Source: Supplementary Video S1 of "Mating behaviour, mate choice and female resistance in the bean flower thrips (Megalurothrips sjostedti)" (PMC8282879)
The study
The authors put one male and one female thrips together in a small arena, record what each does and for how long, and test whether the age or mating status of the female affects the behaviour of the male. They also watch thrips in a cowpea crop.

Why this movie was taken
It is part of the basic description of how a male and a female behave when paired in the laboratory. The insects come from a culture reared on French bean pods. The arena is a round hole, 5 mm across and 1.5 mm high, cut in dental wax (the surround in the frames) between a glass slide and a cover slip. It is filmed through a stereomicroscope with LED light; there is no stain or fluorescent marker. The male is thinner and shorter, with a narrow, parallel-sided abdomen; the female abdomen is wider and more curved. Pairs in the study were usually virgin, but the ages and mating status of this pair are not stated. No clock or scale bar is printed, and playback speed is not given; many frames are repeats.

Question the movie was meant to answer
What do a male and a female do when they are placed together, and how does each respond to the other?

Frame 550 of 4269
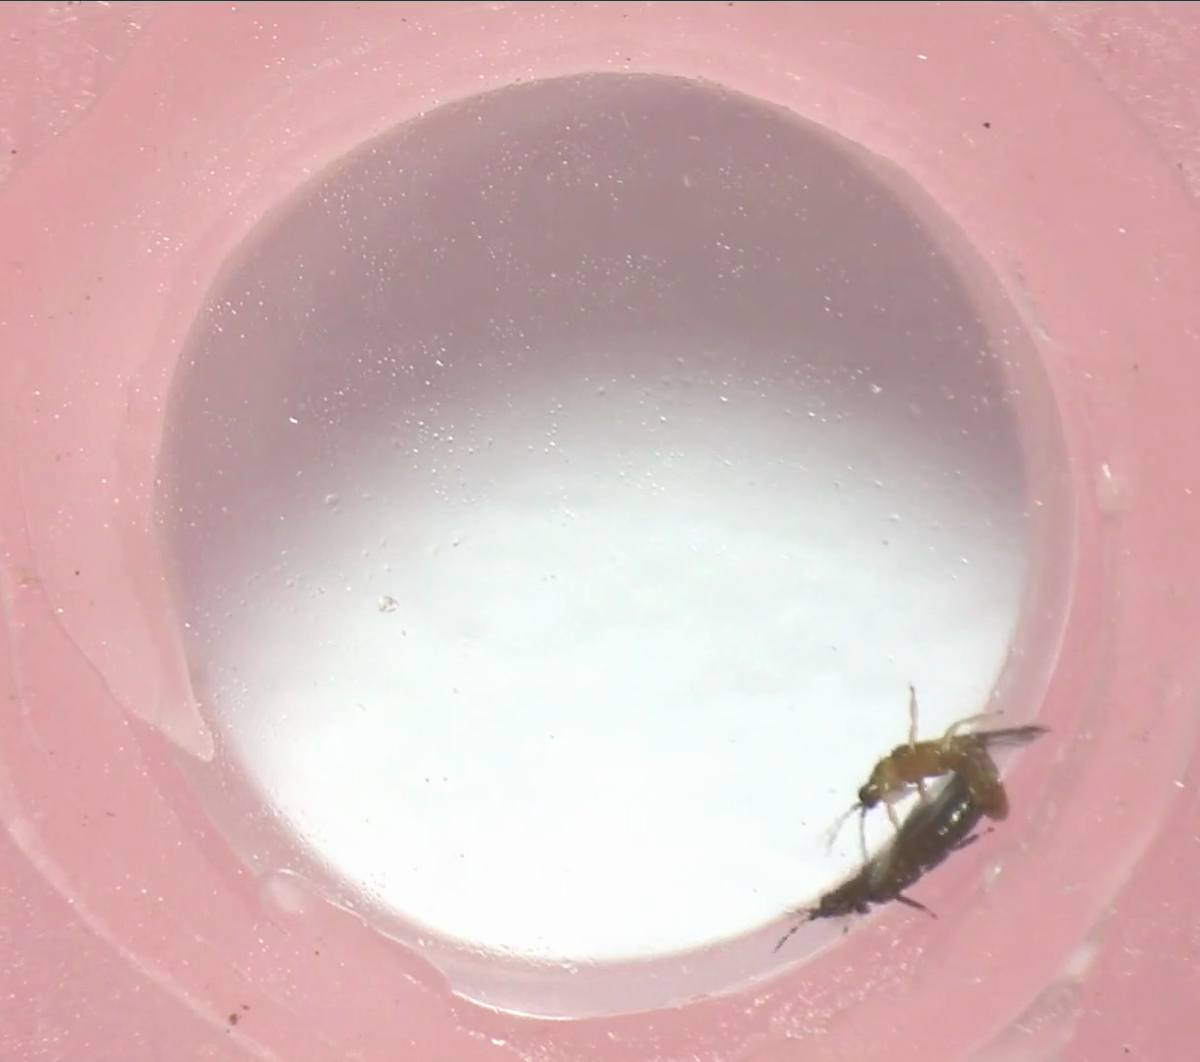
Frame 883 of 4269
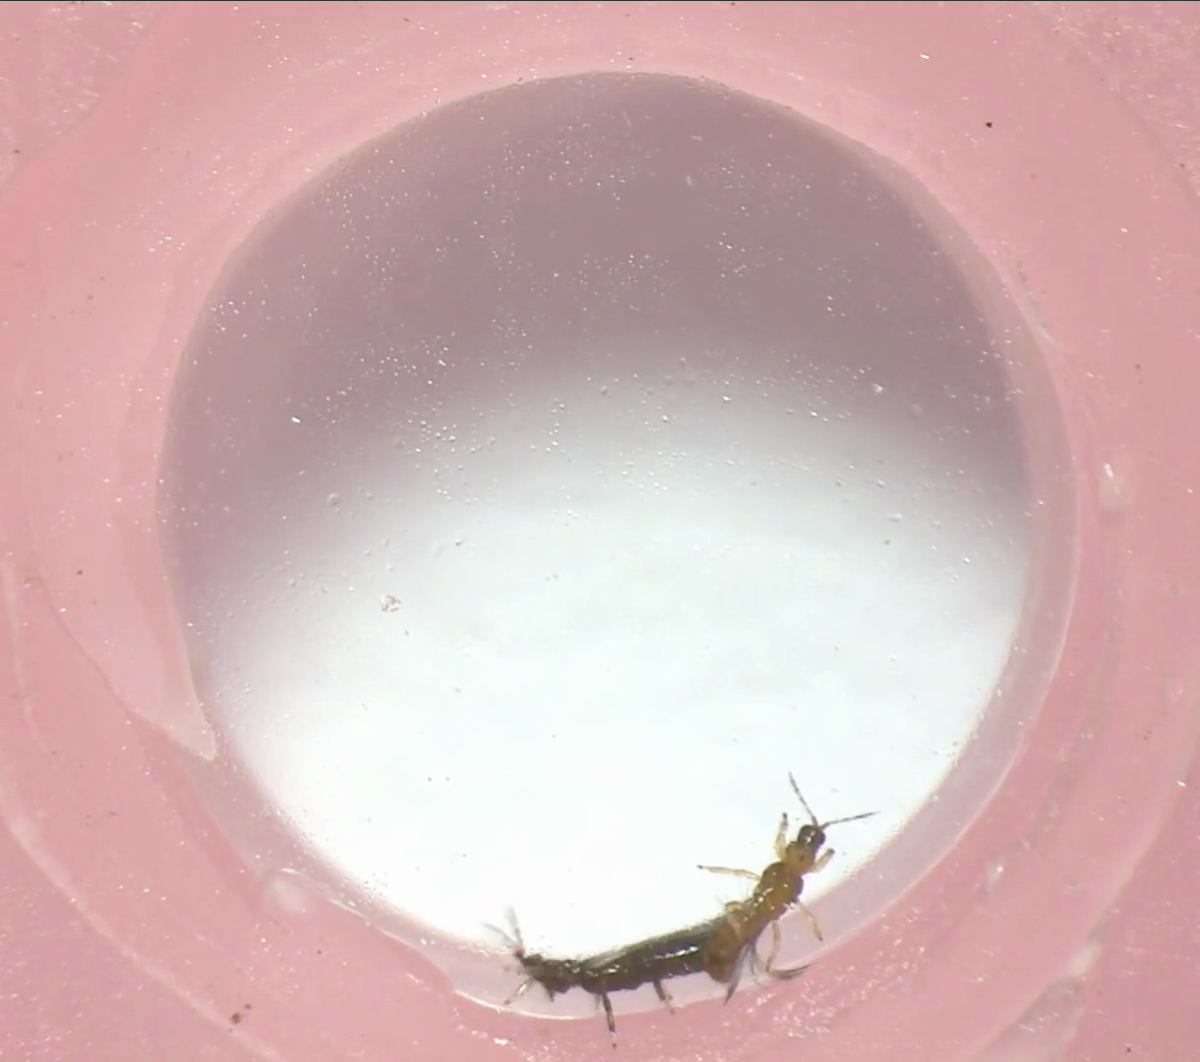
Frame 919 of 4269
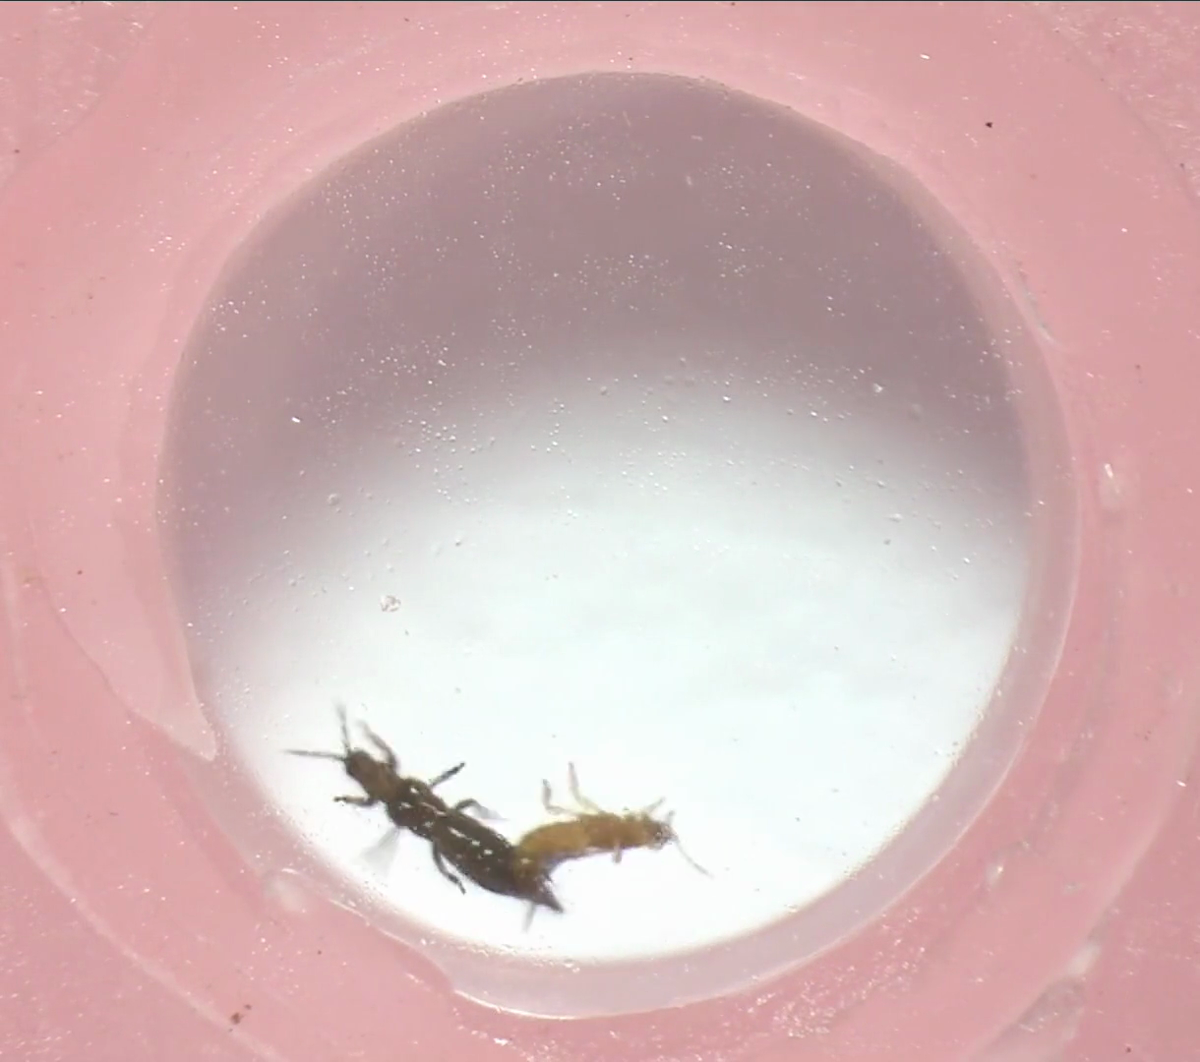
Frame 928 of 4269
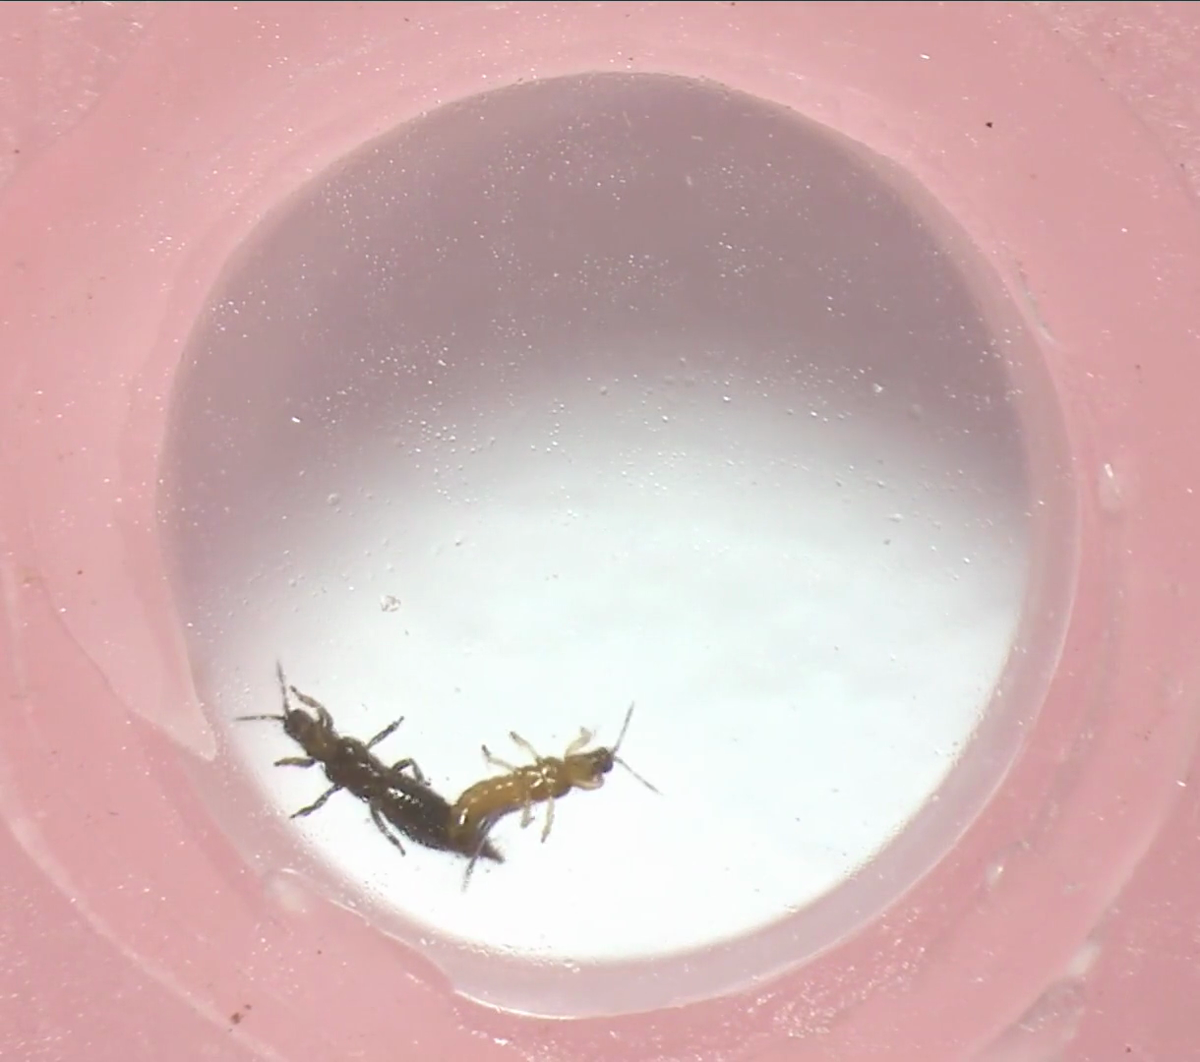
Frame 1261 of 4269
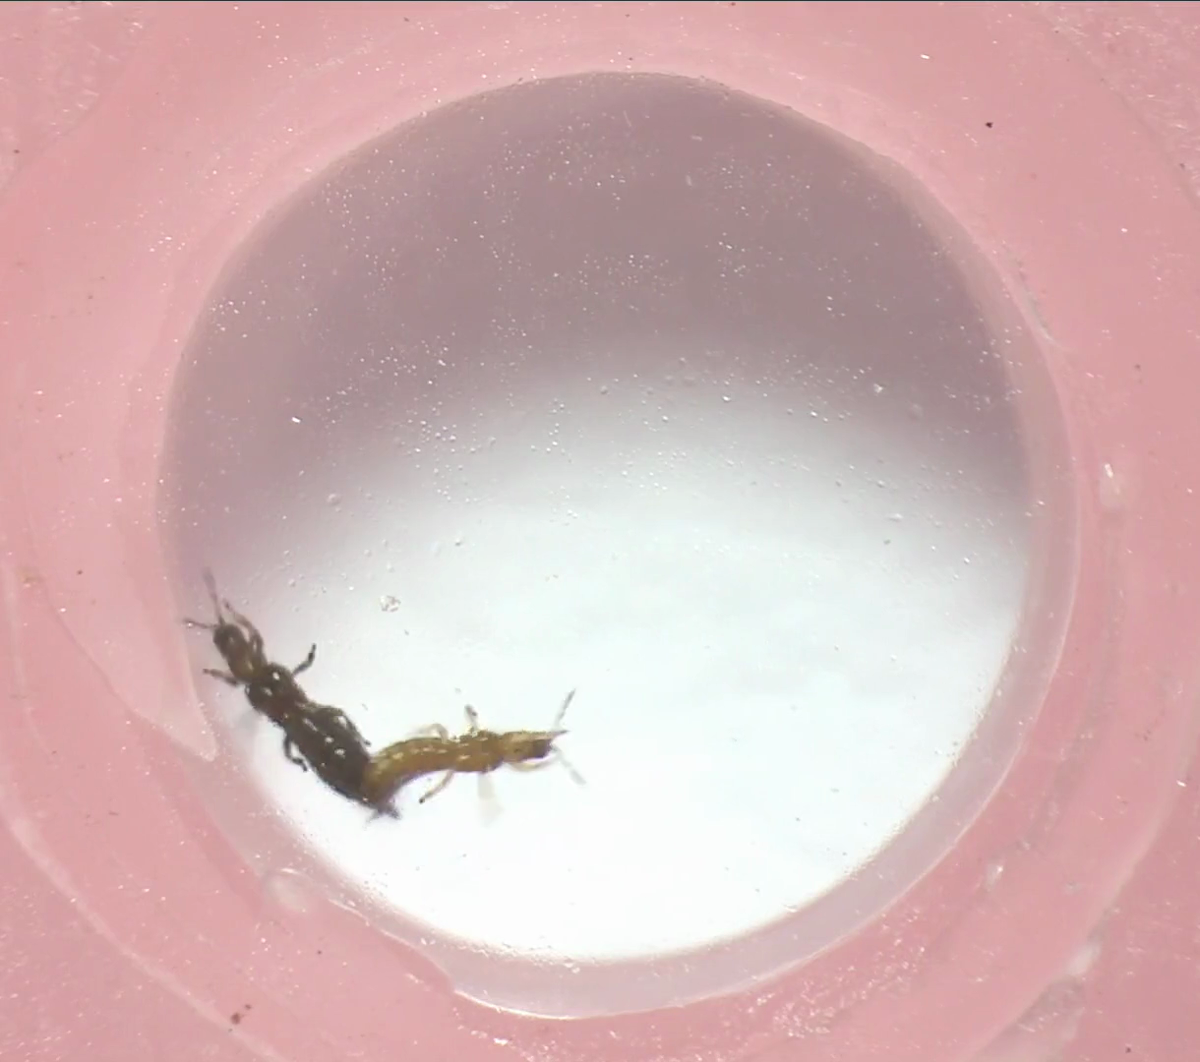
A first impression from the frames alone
The male leaves the female's side and mates end-to-end, facing away from her for nearly all of the coupling. Seen: at frame 550 he leans off her side with his abdomen hooked to her tail end. By frame 610 he faces away, joined only at the abdominal tips, and that posture lasts until frame 4267. Established: thrips males are usually described as staying on or beside the female's back, with a V-shaped posture as an occasional outcome. Inference: end-to-end coupling may be this species' regular mating position, reached by an active turn, and not an accidental slip. It would remove grip and stroking as means of control and leave the genital joint as the main link.

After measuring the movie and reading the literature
Thrips mate in a V; female walks off
In this one filmed pair the female walks forward soon after coupling and the two spend nearly the whole mating in a V joined at the abdomen ends, a posture the source paper already describes as usual for the species.

What could not be tested comes first. There is one pair and one movie, no clock, and only every eighth frame in top view. Footfalls are not visible, so whether the male is pulled round or steps round is an inference.

The first reader noticed that the male leaves the female's side and that the two then mate tail to tail. The posture is real. They struggle along the wall, he appears with his abdomen hooked to her tail end, and by frame 609 they face apart. The body axes open from 45 to 149 degrees between frames 545 and 609, and in 83 of 83 later sampled frames they are more than 90 degrees apart. The settled shape is an open V of about 109 degrees; it nears a straight line only at the end.

The suggested active turn by the male is not favoured. While the V opens, the female advances in 9 of 9 steps. The front of the male goes backward in 6 of 9 and slightly forward in the first 3. Those early steps, and the fact that his own body turns most, count against a purely passive male. She later shifts the coupled pair twice, advancing in 11 of 12 steps while he goes tail-first in 12 of 12. As a control, at separation he advances in 10 of 10 steps and she in none.

The source paper already reports the main points. After a median of 5 s on top (n = 42), the female moves away so that the pair forms a V, in which they usually stay still for most of copulation; field pairs also spend a long time in it, and this video is cited as the example. Fig. 1 shows the sequence; Figs. 2 and 3 concern resistance. The Discussion compares species and notes that stroking, and perhaps chemical marking of the female, is cut short. The field pairs, more than this movie, argue against the wall or ceiling as the cause.

Two other papers I opened show that the V is known in thrips but varies: occasional and after stroking in F. occidentalis, rare and judged accidental in Thrips tabaci.

So the idea that this is the species' regular mating position is right but published. The active turn is less likely than the female walking off, which is what the authors say. All that remains is that, in this one pair, she moved him twice more during copulation. That is a small detail with an untested mechanism.

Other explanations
(1) Active turn by the male (first reader): about 18% as main cause. For: he leans off at 545, goes forward 9-14 px in 3 of 9 steps, and rotates about 117 deg. Against: 6 of 9 steps are backward while she advances in all 9; the authors name the female as the mover. A mixed cause is quite possible.
(2) Slip, or an effect of wall or ceiling: under 5% as the general explanation. For: in this one pair the turn happens along the wall, so this movie alone cannot exclude it; in Thrips tabaci the V is rare and judged accidental. Against: it holds away from the wall at 921-1249, and field pairs spend a long time in it.
(3) Segmentation or editing artefact: under 1%; plain in raw frames and in Fig. 1c.
(4) Only a separation phase: excluded for this pair, 83 of 83 frames from 609 on.

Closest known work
Nearest: PMC8282879 (source, opened). Same species, arena and posture, also in the field; it names the female as the mover and discusses the loss of stroking. What is left over is the step-by-step measurement and her two later shifts of the coupled pair, both from one pair.
PMC6797189 (F. occidentalis, opened at passages): same V and same male walk-off, but the V is only sometimes seen, after stroking has ended.
PMC8945011 (T. tabaci, opened at passages): V in four cases only, judged accidental; says it seems common in some other thripids.
PMC4573522 (T. tabaci, opened at passages): the passages returned hold nothing on posture.
F. schultzei (Milne et al.): known only as cited in the two papers above, not opened.

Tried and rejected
A segmentation asked for a missing frame and a full-resolution run returned no output; a check replaced both. The claim that the wall or ceiling forces the V was weighed and set aside on the paper's field account, not on this movie alone. My earlier wording that she moves and he stays was too simple: he moves too, backward in most steps. Searches for posture in related genera gave no further open description.

